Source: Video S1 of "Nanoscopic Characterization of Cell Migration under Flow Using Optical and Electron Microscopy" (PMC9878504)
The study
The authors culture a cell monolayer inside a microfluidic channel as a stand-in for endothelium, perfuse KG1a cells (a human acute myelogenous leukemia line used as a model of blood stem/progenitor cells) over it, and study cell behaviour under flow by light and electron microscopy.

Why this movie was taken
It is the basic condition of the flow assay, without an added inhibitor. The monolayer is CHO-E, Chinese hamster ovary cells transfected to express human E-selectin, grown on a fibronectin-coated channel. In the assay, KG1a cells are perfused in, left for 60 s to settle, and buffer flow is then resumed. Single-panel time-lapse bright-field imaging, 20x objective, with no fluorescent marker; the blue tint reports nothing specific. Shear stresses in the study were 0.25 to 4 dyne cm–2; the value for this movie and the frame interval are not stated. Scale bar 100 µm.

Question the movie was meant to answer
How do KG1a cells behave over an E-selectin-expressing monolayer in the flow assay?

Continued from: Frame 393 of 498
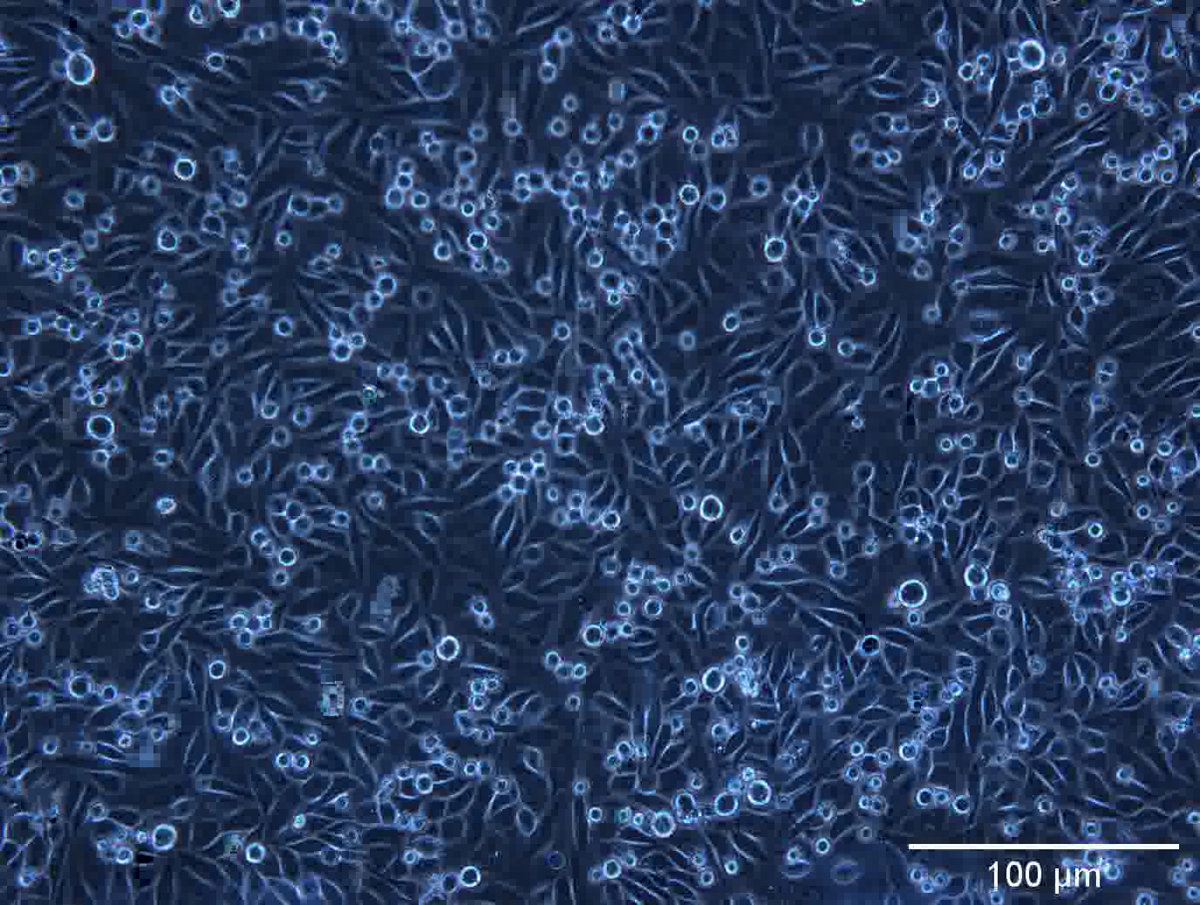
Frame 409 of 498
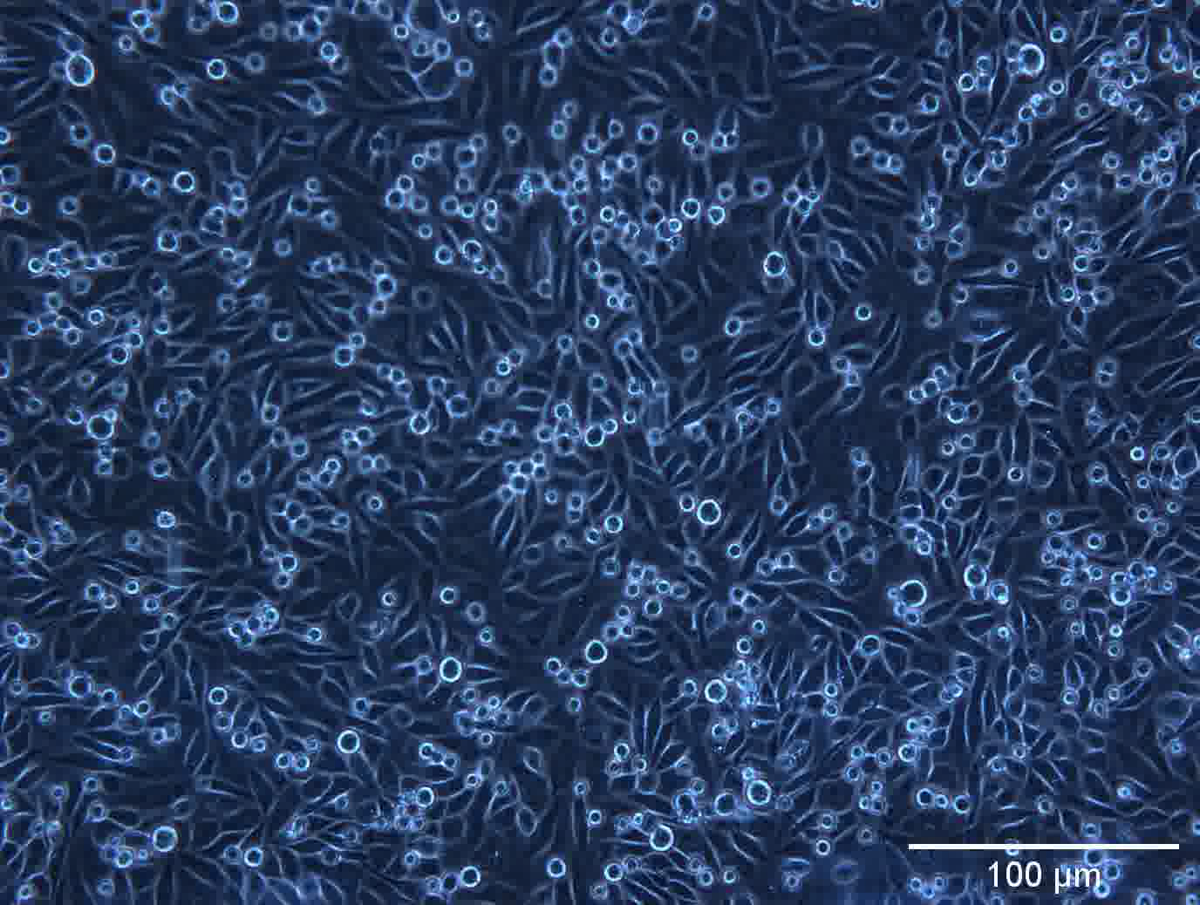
E-selectin is probably re-holding a cell that had been slipping. The large cell left of centre whose fate I could not see reappears close to where it vanished, so it was braked rather than lost. It then creeps only about 2 µm in the first half of the interval and roughly another 9 µm in the second. Compression briefly hides it, so that later advance could be one slip or faster rolling.

Another large cell nearby slows as it joins a curved row of smaller, nearly stationary cells, covering nearly half its 6 µm in the first third. Here the neighbours could block or shelter it as readily as new bonds could brake it. A third, a little downstream of mid-field, rolls about 8 µm with only mild slowing, so flow has not stopped, and faint streaks suggest unbound cells still passing.

Most other mobile large cells advance about 2 to 7 µm. The fixed ones remain round and unspread, their identity unresolved.

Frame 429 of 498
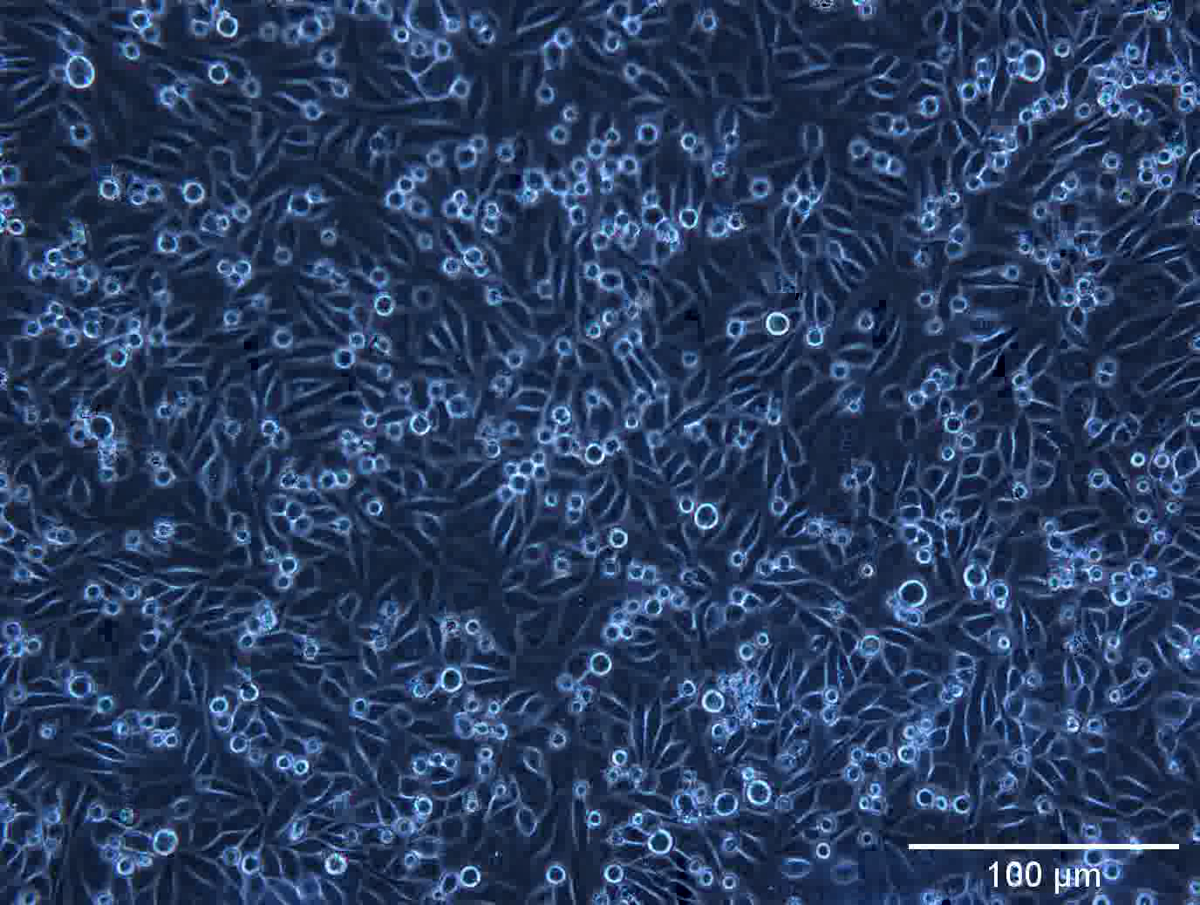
E-selectin is probably holding some rolling cells in repeated, temporary stops, with braking and slipping alternating beneath the same cell. A large, sparsely neighboured cell low on the left advances about 20 µm early, nearly pauses for several frames, then leaves its place. What is apparently the same cell ends roughly 23 µm farther downstream, still round. Sequential loss of loaded bonds followed by renewed binding fits, though compression blurs the first advance and the frames cannot show whether the cell lifted off or stayed tethered.

In the upper field, right of centre, a large cell, probably the one I saw slip and slow earlier, now moves about 22 µm, with nearly half in the last two frames. Its earlier hold was therefore reversible. A smaller cell, perhaps shed from a left-central cluster, slides about 9 µm to the upstream end of the curved row, so such rows can grow by catching up.

Most other mobile large cells advance about 1 to 7 µm; the fixed ones remain round and unspread.

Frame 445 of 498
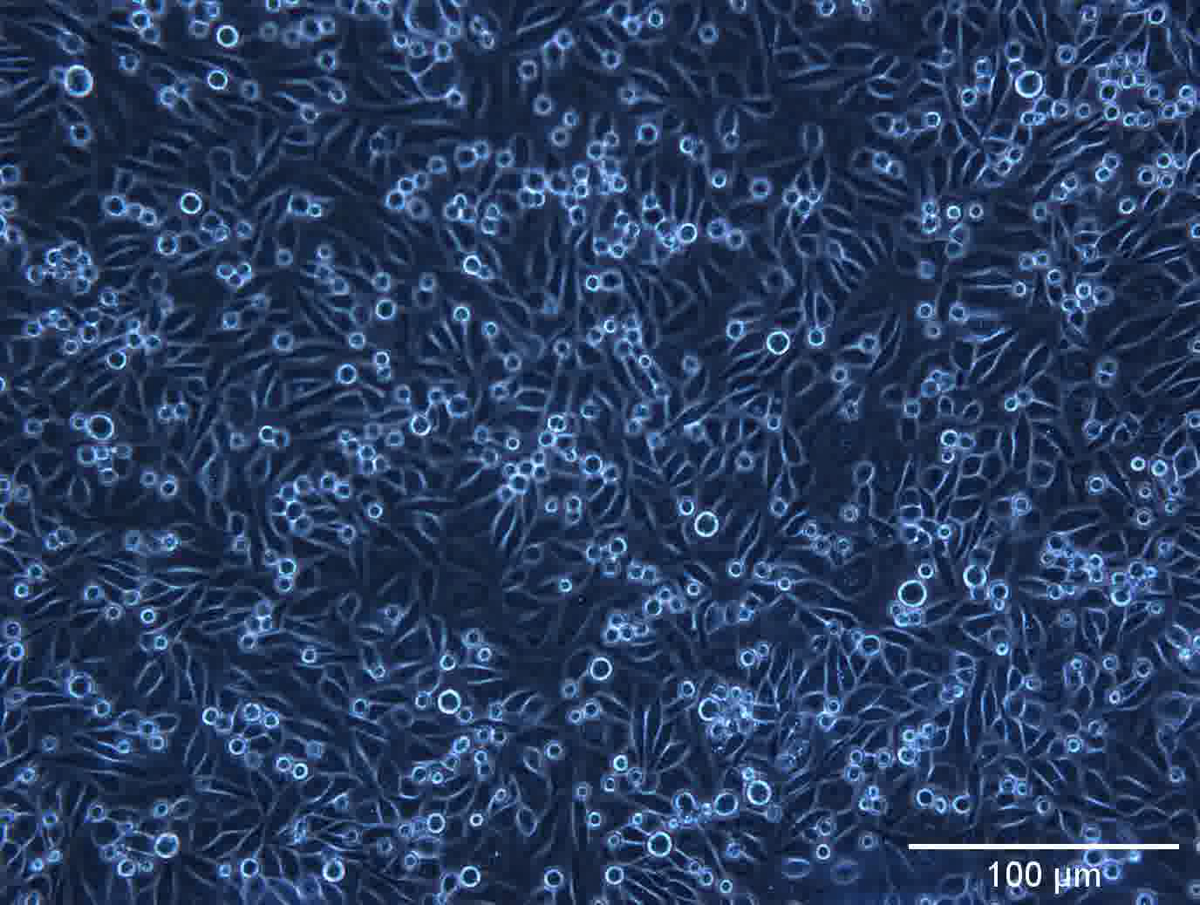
E-selectin is probably braking one recently slipped cell while letting others roll on at their own pace. In the upper field, right of centre, the large cell that is probably the repeat slipper moves about 7 to 8 µm, over half of it in the first quarter of the interval, then creeps only about 2 µm. A smaller round cell alongside holds its place, so added bonds, or shelter from that neighbour, could explain the braking. Compression blurs the early step.

A large cell low and left of centre advances about 8 µm fairly evenly, and another just below mid-field makes most of its 3 to 4 µm late. Flow therefore has not simply weakened everywhere.

A smaller cell above mid-field apparently leaves a large companion and travels about 18 µm, while the companion moves only about 3 µm. They were not lastingly attached, and the smaller cell probably had fewer bonds. Other mobile large cells advance about 2 to 7 µm; the fixed ones remain round and unspread.

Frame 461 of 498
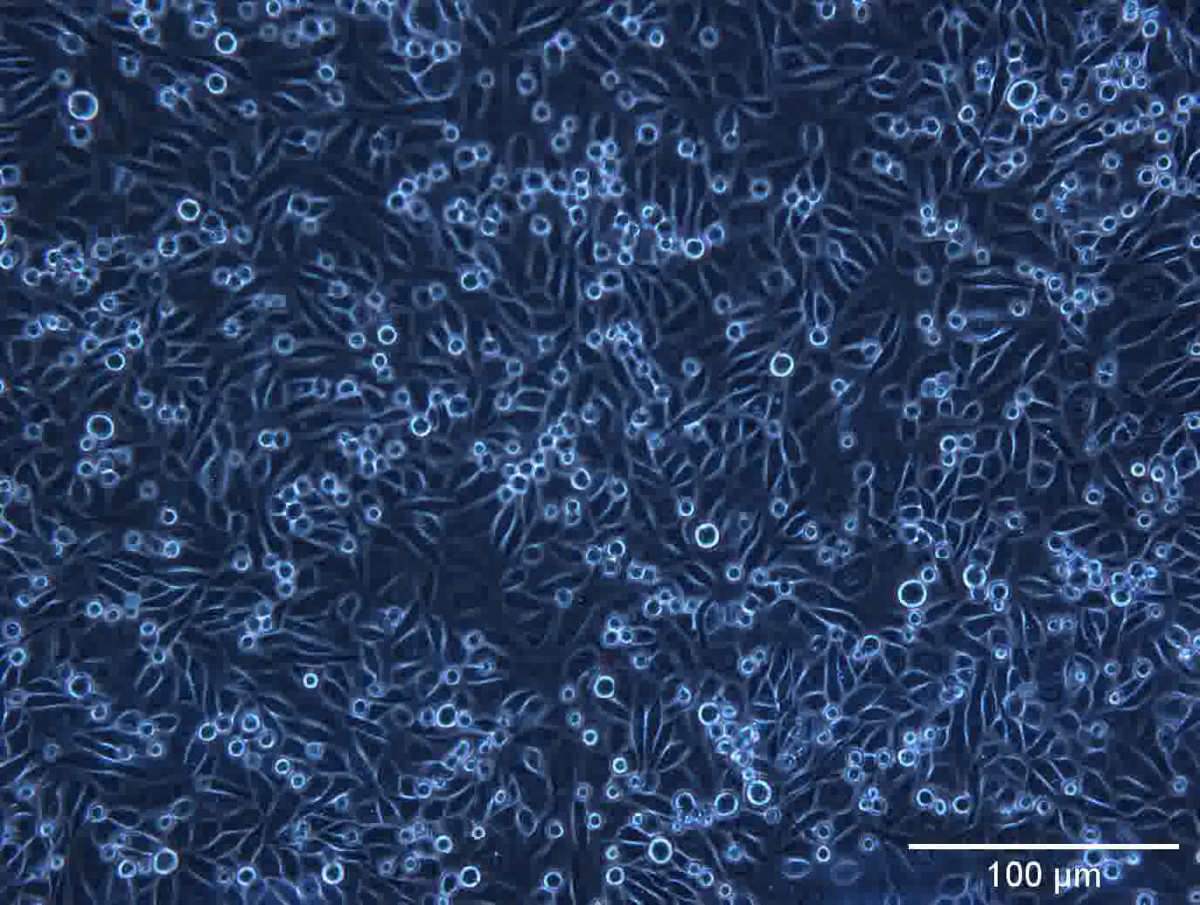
E-selectin is probably holding some cells lightly and then letting them speed up, while others beside them stay slow. A left-of-mid-field round cell barely moves for the first ten frames, then rolls about 8 to 9 µm in the last six. Most of that advance follows the compression refresh, so it is probably real. Loss of loaded trailing bonds before leading ones replace them would fit. A smaller cell downstream of it does the opposite, moving about 10 µm and then slowing to 1 to 2 µm. The isolated large cell right of mid-field and one below mid-field also gain pace late, so braking stays local.

Low in mid-field, the aggregate slides again, by about 9 µm, starting near mid-interval as a downstream blur. When it clears, the small cells form a loose string along the flow, reaching a fixed large cell. Drag may have spread members with unequal hold, with the fixed cell obstructing or sheltering those behind it.

Most other mobile large cells advance about 2 to 9 µm. The fixed ones remain round and unspread.

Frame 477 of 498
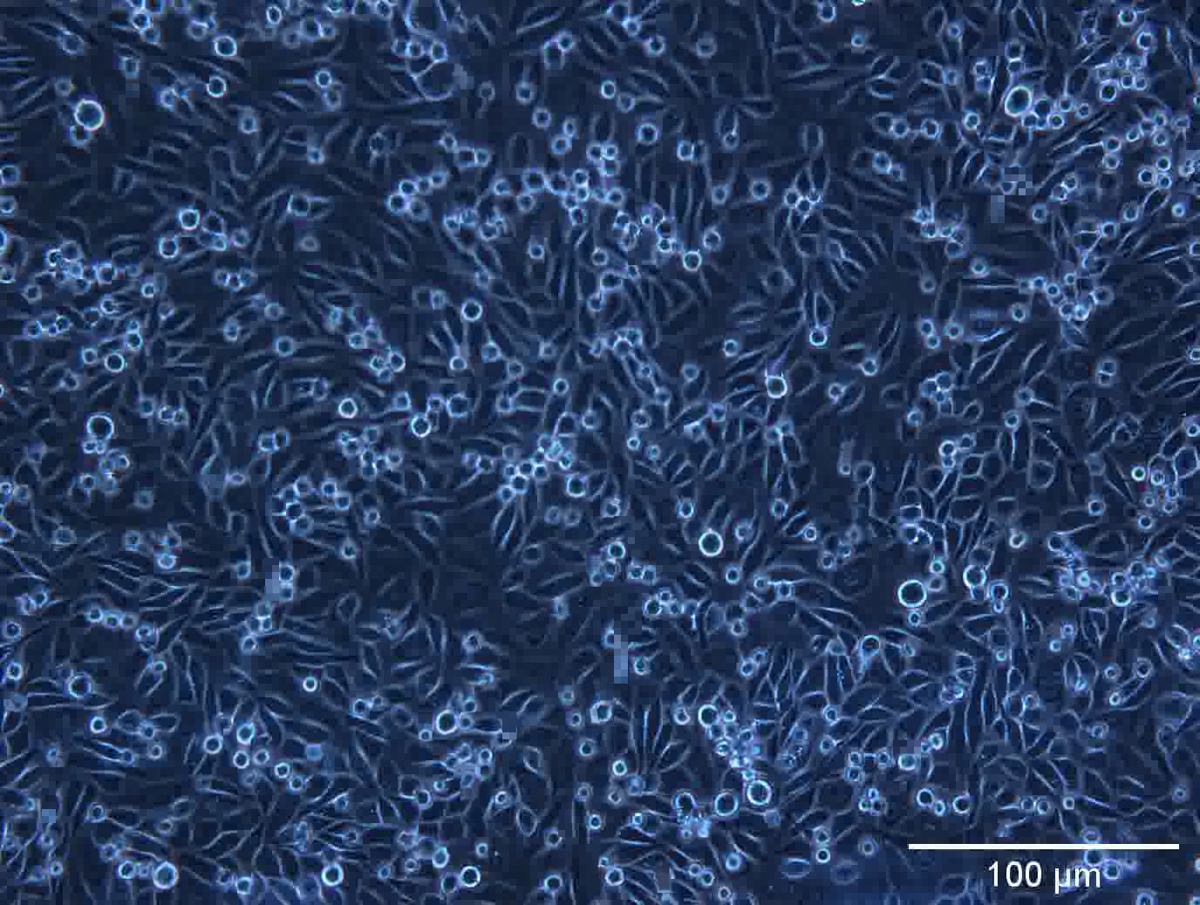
E-selectin bonds are probably still being lost and replaced at different rates beneath neighbouring cells. A large cell just below mid-field creeps about 2 µm in the first half of the interval, advances roughly 6 µm in the next four frames, then nearly stops as it draws level with a smaller cell. Bond failure followed by rebinding fits, though shelter from that neighbour could also brake it.

The left-of-mid-field cell that sped up earlier now rolls about 10 µm fairly steadily, so its acceleration did not end in release; it finishes against a short chain of small cells. The isolated cell right of mid-field covers only about 3 µm, so its late gain in pace was not kept. In the upper field, right of centre, the repeat slipper moves about 8 µm without another abrupt slip. A cell farther upstream, left of centre, moves about 11 µm, mostly while compression obscures it, then only 1 to 2 µm more.

The string of small cells still ends at the same fixed large cell, consistent with obstruction or shelter. No cell visibly spreads.

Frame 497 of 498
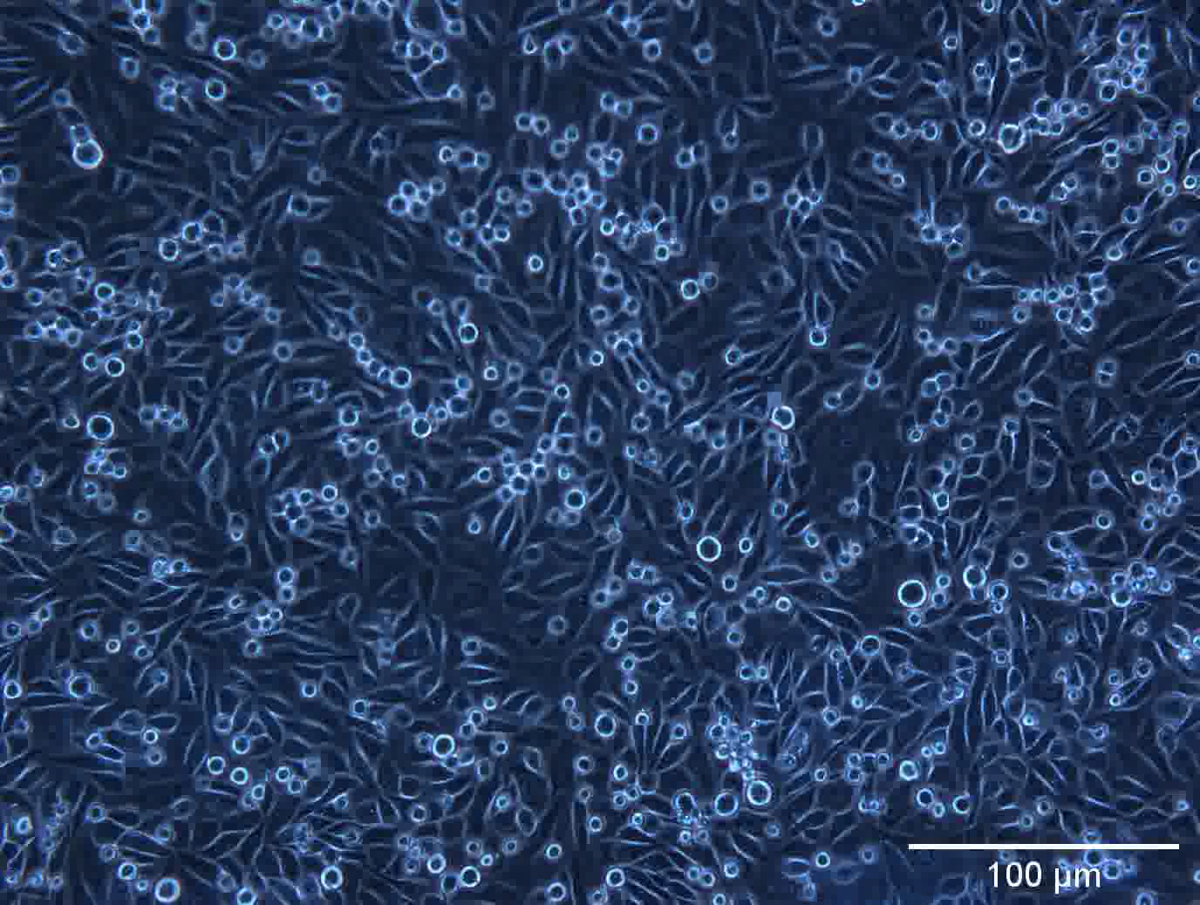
E-selectin is probably still catching cells that slip, so the movie ends with rolling under way rather than with firm arrest or wholesale release. Below mid-field, a medium-sized round cell creeps about 2 µm, leaves its place, and is apparently held again within about three frames some 20 µm downstream. It then hardly moves, just behind a smaller cell. Failure of several loaded bonds followed by rebinding fits, though that neighbour may have helped stop it.

Several large cells brake over the interval: one at the upper left covers most of its 14 µm early, and the isolated one right of mid-field roughly halves its pace. An upper-right cell instead makes most of its 13 µm late, although its jump coincides with the compression refresh. Local bond turnover therefore still fits better than a fading flow.

The CHO-E sheet stays in place, and no round cell visibly spreads. The basic assay thus shows slow, intermittent rolling; without a blocking control, E-selectin dependence remains inferred, as does the fixed cells' identity.

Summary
The CHO-E layer presents human E-selectin. From other work, PSGL-1 and CD44 on KG1a cells bind it, and rolling is slower where E-selectin is denser [PMC8280113]. Drag breaks loaded trailing bonds while new ones form ahead, so a cell can roll instead of washing away.

At frame 1, many round cells lie on the spread CHO-E sheet. By frame 13 some creep along the flow axis while faint streaks, probably unbound cells, race past. From frame 72 to the end, most trackable small round cells and some large ones advance unevenly. Some roll steadily (frames 281 and 345). Others slip and are apparently caught again (frames 129, 193, 393, 429 and 497), as is a whole aggregate (frame 161). Neighbours speed up and slow independently (frames 313 and 361), while the typical pace of moving cells stays near 0.11 to 0.15 µm per frame from frame 13 to 497. Local bond number therefore probably sets pace more than a change in channel-wide flow. In the kymograph, sloping, stepped tracks cross level bands from the stationary CHO-E layer. No round cell visibly spreads, and rolling continues at frame 497.

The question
Over this monolayer, KG1a cells mostly show slow, intermittent rolling: they creep, pause, slip and are often held again while staying round. For example, an isolated cell right of mid-field advances about 16 µm from frame 313 to 409 and about 15 µm more by 497. The movie answers the behavioural question clearly in outline (frames 72 to 497, and the kymograph) but only partly in detail. Without the frame interval or shear stress, speeds per second cannot be given. Compression blurs many slips, and small crowded cells cannot be followed reliably. This movie has no comparison of its own, but the study's other two movies supply one. With 10 mM EDTA, and over CHO-K cells, occasional or early streaks pass, yet none of the round outlines that could be followed rolls (0 of 529 and 0 of 40, against 646 of 1087 here). KG1a binding to E-selectin needs calcium [PMC8280113], so both comparisons support E-selectin as the cause of the holding and rolling. EDTA is not specific to selectins, and far fewer cells are in view on CHO-K.

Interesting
1. Stepwise aggregate movement. One clump of small cells can be followed from beside an isolated large cell in the upper centre (frame 1) to a fixed large cell low in the field (frame 497), about 180 µm. It stalls, then slips at about frames 25 to 31, 160, 207, 302, 373 and 453, staying largely together before stretching out. Its members may share load until several contacts fail together. I am fairly sure of the steps, less of their sharpness. Uncompressed, fast imaging with membrane-labelled cells, at several shear stresses, would test this.

2. Fixed round cells. Several large ones keep their places from frame 1 to 497 while similar-sized cells roll past. Similar large, bright round cells also stay fixed throughout the EDTA movie, where selectin bonds should fail. Rounded CHO-E is therefore more likely than selectin-held KG1a, but other firm adhesion is possible. Immobility is certain, identity is not. Labelling KG1a before perfusion, with a DNA dye for mitosis, would separate them.

3. Curved rows. Small cells gather in arcs across the flow (frames 161 and 497). Braked leaders, disturbed flow, cell–cell adhesion or patchy E-selectin could cause this. The rows are clear, the cause is a guess. Varying cell density and mapping E-selectin with a non-blocking antibody would help.

